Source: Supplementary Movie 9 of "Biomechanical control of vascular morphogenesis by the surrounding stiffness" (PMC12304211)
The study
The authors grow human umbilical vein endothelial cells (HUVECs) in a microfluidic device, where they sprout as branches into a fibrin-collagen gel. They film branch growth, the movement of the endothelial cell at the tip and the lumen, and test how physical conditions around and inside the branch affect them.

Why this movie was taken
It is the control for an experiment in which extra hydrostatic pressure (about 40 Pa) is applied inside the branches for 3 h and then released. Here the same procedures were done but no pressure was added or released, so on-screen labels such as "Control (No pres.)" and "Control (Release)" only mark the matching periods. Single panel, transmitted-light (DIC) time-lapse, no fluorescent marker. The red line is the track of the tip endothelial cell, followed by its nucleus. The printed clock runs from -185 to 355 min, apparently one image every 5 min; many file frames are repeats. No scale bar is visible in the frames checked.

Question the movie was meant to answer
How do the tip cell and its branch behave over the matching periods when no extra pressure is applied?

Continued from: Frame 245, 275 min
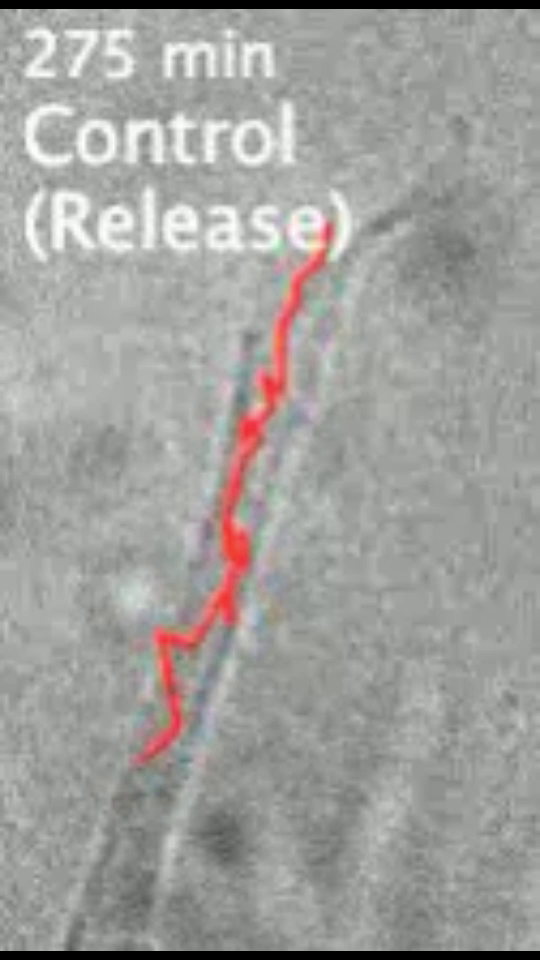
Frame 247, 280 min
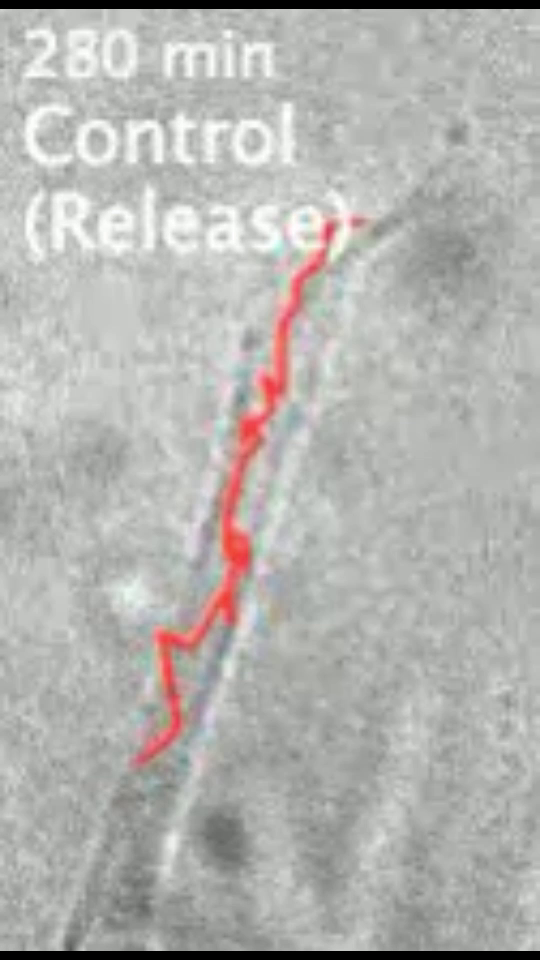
The tip cell's body has shifted sideways: since 265 min its nucleus has moved almost perpendicular to its recent path and now lies close to the base of the leading process. The track shows only the two end positions, so this could be a quick jump or a gradual shift over 15 min. It supports the earlier reading that the process was steering the cell before the body followed. Its adhesions have probably matured enough to bear load, letting actomyosin draw the nucleus toward it. The process stays extended and now looks more continuous, so it has not visibly shortened during the pull, unlike the arm around 70 min. Actin assembly at its far end could have kept pace, although the brighter image may simply reveal more of it. Because the label covers part of the tip, a tracking correction could exaggerate the sharp angle.

Behind it, the shaft stays continuous into the base of the process, without clear narrowing or recoil. A sharp sideways shift like this therefore also belongs to baseline behaviour, with no pressure change needed.

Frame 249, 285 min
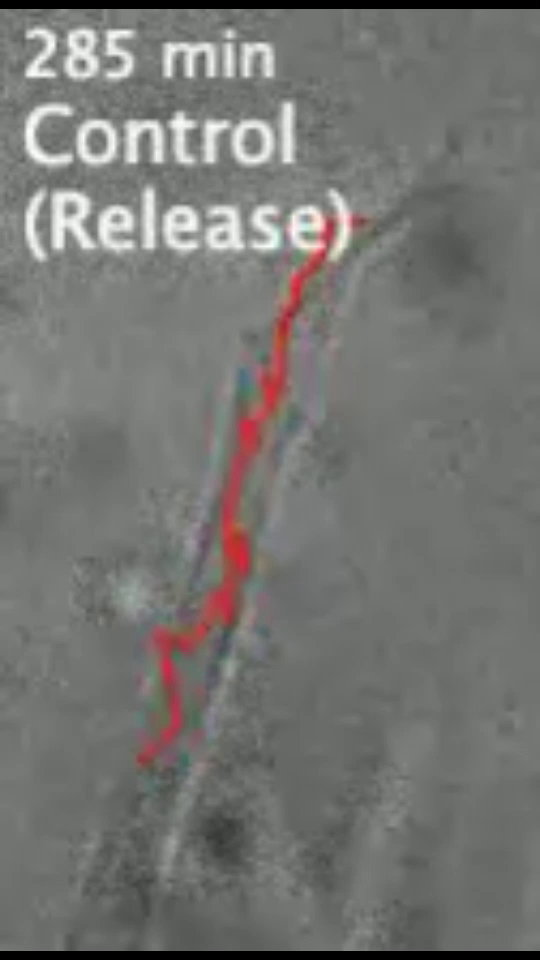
The tip cell keeps its leading process extended along the sideways heading. Its nucleus has no newer tracked position than 280 min, so the unchanged track neither confirms the turn nor rules out tracking error, and the label still covers part of this region. If the turn is real, the cell is probably consolidating adhesions around its new position before it can pull again.

The persisting process shows that protrusion is still polarised to that side, but not yet that the whole cell has committed to it. Its far end may reach slightly farther into the gel, although the abrupt dimming of the image makes such a small gain uncertain.

Behind it, the shaft stays joined to the process, without visible recoil or narrowing. The fainter wall near its base fits the dimming better than retraction.

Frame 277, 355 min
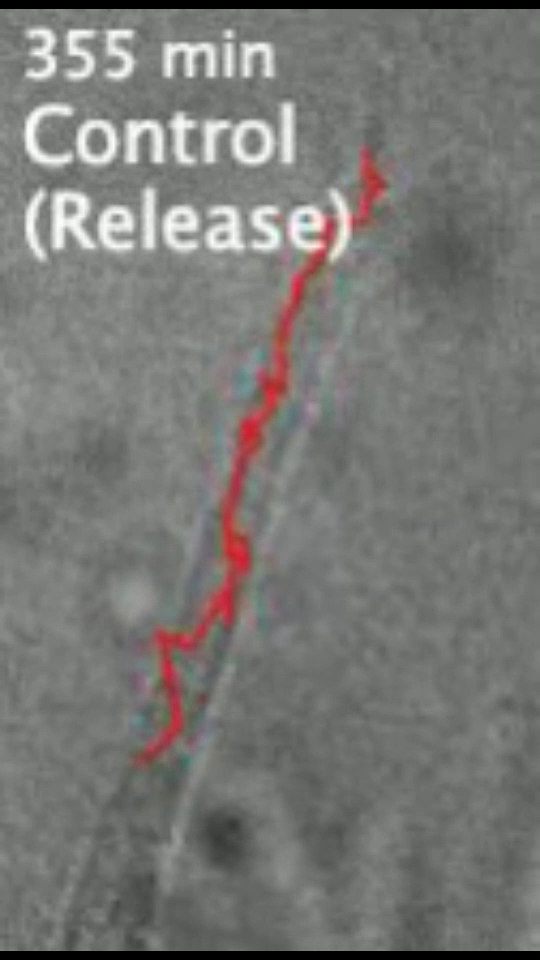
The tip cell abandons its sideways turn and heads back along the branch's original direction, resolving another fork. By 295 min its nucleus had stepped forward beside a new process pointing ahead, while the sideways process persisted. The nucleus then hovered at its 310, 325 and 340 min positions, shifting only slightly toward the side arm. That arm shortened into dark, rounded remnants by 315 to 320 min, was only a faint trace around 340 min and was gone by 355 min, when the nucleus had stepped forward along the surviving heading. Probably the side arm's adhesions failed, leaving contraction to pull against the forward arm, as in the fork resolved around -95 min. The sideways shift was a detour, not a lasting change of polarity.

The shaft stays continuous and its wall can be followed almost to the tip, faintly. Its proximal part has broadened by another tenth, to about one and a half times its width before 0 min. With no pressure added, that broadening is baseline growth, perhaps of the lumen or of cell number. Nearly three hours after the sham release, the tip still advances by probing, pausing and stepping. This branch shows that recovery from a pause and sharp redirection both occur without added pressure.

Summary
A tip endothelial cell leads this sprout. It probes the gel with actin-rich processes, probably anchors some through integrins, and draws its body forward by actomyosin contraction. Followers, joined to it by VE-cadherin junctions in such branches, extend the shaft. Its nucleus is tracked only every 15 min, so shorter holds and jumps cannot be judged, although the processes can be followed every 5 min.

From -185 to about -95 min, the tip cell advanced along a zigzag path while competing processes came and went. It then slowed, with no net gain from about -65 to 10 min despite renewed forking around 0 min. Clear forward steps resumed by 25 and 40 min, with further gains by 55 to 70 and by 160 min. During the sham release it crept forward at almost every position to 250 min and reached sideways from about 240 min. Its nucleus had shifted toward that process by 280 min, but the process was lost and the nucleus had resumed the original heading by 355 min.

The branch stayed continuous, and its walls became traceable along ground the tip had crossed, indicating elongation without visible regression. Its proximal shaft also broadened gradually, to about one and a half times its width before 0 min. The lumen was not resolved.

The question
Largely answered for this one branch. Without added pressure, the tip cell makes net forward progress in all three 3 h periods: about a third, two fifths and just over a quarter of its total advance. The branch lengthens with it, as walls traced farther forward show. Neither sham switch brought an abrupt change in the branch: the nucleus was already parked before 0 min and still parked at 10 min, and it made a small forward step between 175 and 190 min, across the sham release. Recovery by 25 min shows that acceleration during the matching period can be spontaneous. In the pressurised companion movie (Movie 8), the tip instead falls back along its own track after loading and a rounded lumen end lies just behind it by 175 min; nothing like that happens here. Suppressed elongation under intraluminal pressure, through stretching of the cells, was also found in an earlier HUVEC on-chip study (PMC9098626). Tip advance is clear; elongation is well supported, though faint walls leave its rate uncertain. Slow broadening of the shaft without pressure means that width alone is not a sign of loading. Lumen behaviour is unanswered, and one branch without a scale bar cannot give typical speeds or variability.

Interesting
Forks often ended with one arm lost and the nucleus moving along the survivor (-95 and 355 min). Arms may compete through adhesion strength. I am moderately sure of the sequence, but not of the mechanism. Traction microscopy with labelled paxillin, or laser cutting one arm, would test it.

The long arm shortened as the nucleus advanced by 70 min, suggesting that contraction pulls the body forward. The gain by 160 min is weaker evidence, because that arm had already faded and short new processes had appeared, and at 280 min the nucleus shifted without visible shortening. Confidence is low. Water inflow can also drive tip cells, as in zebrafish (PMC11841990). Imaging F-actin and nuclei at short intervals while acutely inhibiting myosin II would test it.

The tip nucleus zigzagged early, yet the shaft behind became fairly straight. Junctional tension or follower rearrangement may straighten the branch, or the nucleus may simply wander within a wide cell. I am fairly sure of the geometry and unsure of the cause. Three-dimensional imaging of membranes and nuclei, plus junction ablation to measure recoil, could separate these.

